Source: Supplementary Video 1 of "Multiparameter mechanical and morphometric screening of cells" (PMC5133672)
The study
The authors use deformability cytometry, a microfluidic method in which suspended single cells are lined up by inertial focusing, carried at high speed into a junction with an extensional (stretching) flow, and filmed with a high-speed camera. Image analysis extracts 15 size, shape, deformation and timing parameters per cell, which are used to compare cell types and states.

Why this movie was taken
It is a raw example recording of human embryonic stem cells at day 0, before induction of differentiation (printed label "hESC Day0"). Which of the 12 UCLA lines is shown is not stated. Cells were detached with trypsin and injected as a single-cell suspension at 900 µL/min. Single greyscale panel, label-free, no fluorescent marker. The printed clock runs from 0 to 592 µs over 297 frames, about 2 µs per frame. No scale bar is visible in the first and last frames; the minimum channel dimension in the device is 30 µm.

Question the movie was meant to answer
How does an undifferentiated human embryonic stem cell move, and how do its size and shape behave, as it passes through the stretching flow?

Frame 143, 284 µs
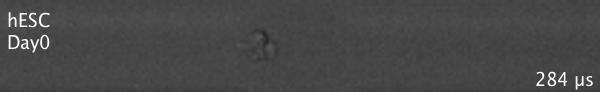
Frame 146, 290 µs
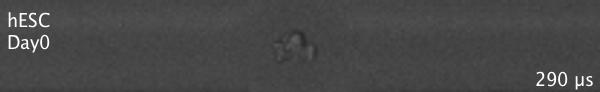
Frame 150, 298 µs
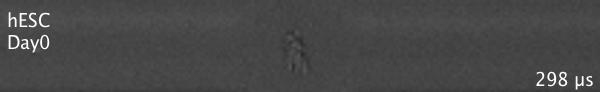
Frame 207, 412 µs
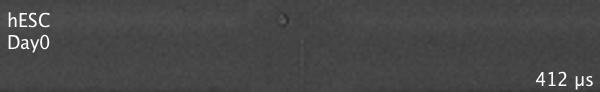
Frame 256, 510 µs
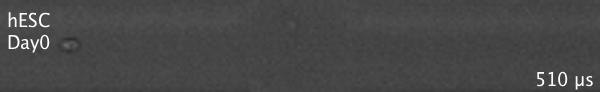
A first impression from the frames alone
A stem cell loses its rim and leaves a long beaded thread held in the junction. Frames show the flattened cell at 372 µs. By 388 µs a thin, uneven line lies along the outflow axis. At 404 µs it spans much of the view, and at 412 µs a remnant persists. The notes follow the outline becoming jagged at 376-378 µs. Inference: membrane and cortex failed, and a filament of membrane, cytoplasm or chromatin was pulled from the tail. A long tether from a cell that later resealed is also possible. Simple ellipsoidal stretching, which shape-based deformability scores assume, does not describe this cell.

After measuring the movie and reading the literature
A stretched stem cell leaves a breaking thread
In one of about seven objects filmed, a human embryonic stem cell drawn out by a stretching flow leaves a thin uneven thread across the junction for about 35 millionths of a second, and the thread then breaks into pieces.

No test of membrane integrity or thread composition was possible: the movie is label-free and the cell's exit is out of view. What follows concerns one event among about seven objects in Video 1.

The first reader's thread is real. A large day-0 stem cell enters at frame 167, reaches the junction with a continuous dark outline, flattens at frames 186-187, becomes triangular and then ragged at 188-190, and is drawn into a cone leaving through the lower exit by about frame 194. What remains is a narrow, uneven line on the outflow axis. Its signal exceeds the highest quiet-window value in 12 of 12 frames from 194 to 205, always in the same column; it fills all 92 rows at frame 199, then opens gaps and ends as short pieces by about frame 210, roughly 34 microseconds after it formed. The end is weak: frame 206 fails the test, 207 passes, and 208-210 lie within noise. No splice falls in this stretch; the only level jump is at frames 132/133.

The motion fits material straddling a stagnation point, with reservations. The upper end climbs about 4 pixels per frame and one bead drifts upward from another that stays near row 42, but lower bright spots recur at similar rows, so part of the beading may be image sampling.

One part of the description fails: the cell does not clearly lose its rim, since dark-edge pixels stay within 302-401 over frames 184-191. Pointed outlines also occur in the first cell and in day-14 cells that leave no clear thread, so a jagged shape alone is not rupture.

The best explanation, by inference, is mechanical tearing with material left behind (about 75%). Free pieces argue for detachment; a tether from a cell that later resealed remains possible. Prior trypsin damage may contribute, as ragged bodies and a clump pass through the same movie.

None of about six day-14 cells leaves a visible thread, but 1 of about 7 against 0 of about 6 says nothing about pluripotency. A faint, drifting streak follows the first cell and slightly exceeds its noise limit; it was not counted.

The paper, as read, does not report the event: Video 1 is cited for high deformability and Figure 1a shows spindles without a thread. Figures 4 and 5 and the supplementary PDF were not seen. HL60 cells are already known to break apart in a cross-flow junction above 600 microlitres per minute. What is left as new is one embryonic stem cell example with a short-lived thread. Whether it affected any deformability score is untested.

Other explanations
1. Membrane tether or trailing tail of a surviving cell that reseals (about 20%). For: the body exits as one mass and its end is unseen. Against: the thread runs to both view edges, then shows free pieces. Some loss of material and survival could both be true.
2. Cell already damaged by trypsin or dying before the junction (a contributing cause, not exclusive; perhaps 30%). For: ragged objects and a clump in the same movie (frames 85-107, 133-168). Against: this cell arrives with a continuous dark rim.
3. Extracellular strand or DNA from another body on the stagnation line (under 5%). Against: no thread visible at the junction just before the cell, and the tail narrows into the thread frame by frame; the preceding clump's remnant leaves downward by about frame 171.
4. Thread itself an artefact or splice (under 2%). Against: 12 of 12 frames above the null maximum, no jump in 133-297, moving upper end. The beading alone is less secure: recurring rows in the lower half fit partly a sampling pattern.

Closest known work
Nearest, opened in part: PMC6428867 (Armistead 2019). HL60 cells in an inertial cross-flow junction rupture and visibly break apart above about 600 uL/min; viability falls below 50% and debris rises. Same: structural failure in extensional flow. Left as new: one example in a day-0 human embryonic stem cell, with a thread lasting about 34 us on the stagnation line and fragmenting; the passages read mention no such thread, but that paper's videos were not seen and may show it.
PMC8471242 (review, opened in part): lysis of several cell types by extensional or capillary flow; bulk assays, no single-cell thread in the passages read.
PMC6445007 (m-DC, opened in part): near-identical method at 750 uL/min; no hit describing rupture.
Not opened: PMC10762167 (viscoelastic mechanoporation), reversible permeabilisation; PMC9054269 (shape descriptors), outline choice affects the readout.

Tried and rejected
A row-count ridge detector was too permissive (null up to 37 rows) and its script stopped before finishing; replaced by the fixed-column median score. That score also rises while a cell body is in view, so only frames without a body were read as thread.
Results against uniqueness: after the first cell a faint, broad vertical feature at frames 48-58 scores up to 2.04, above its segment's null maximum of 1.67; it drifts sideways and appears about 10 frames after the tail has gone, so it was not counted, but an out-of-focus strand cannot be excluded. In Video 2 single frames 202 and 233 score 1.88 and 1.83 against a null maximum of 1.75; isolated, not counted.
A fixed sensor pattern was considered for the beads and only partly rejected: the bead above row 42 drifts, lower ones recur at similar rows.
Day 0 against day 14 (1 of about 7 against 0 of about 6) is uninformative. One over-bright view was useless.

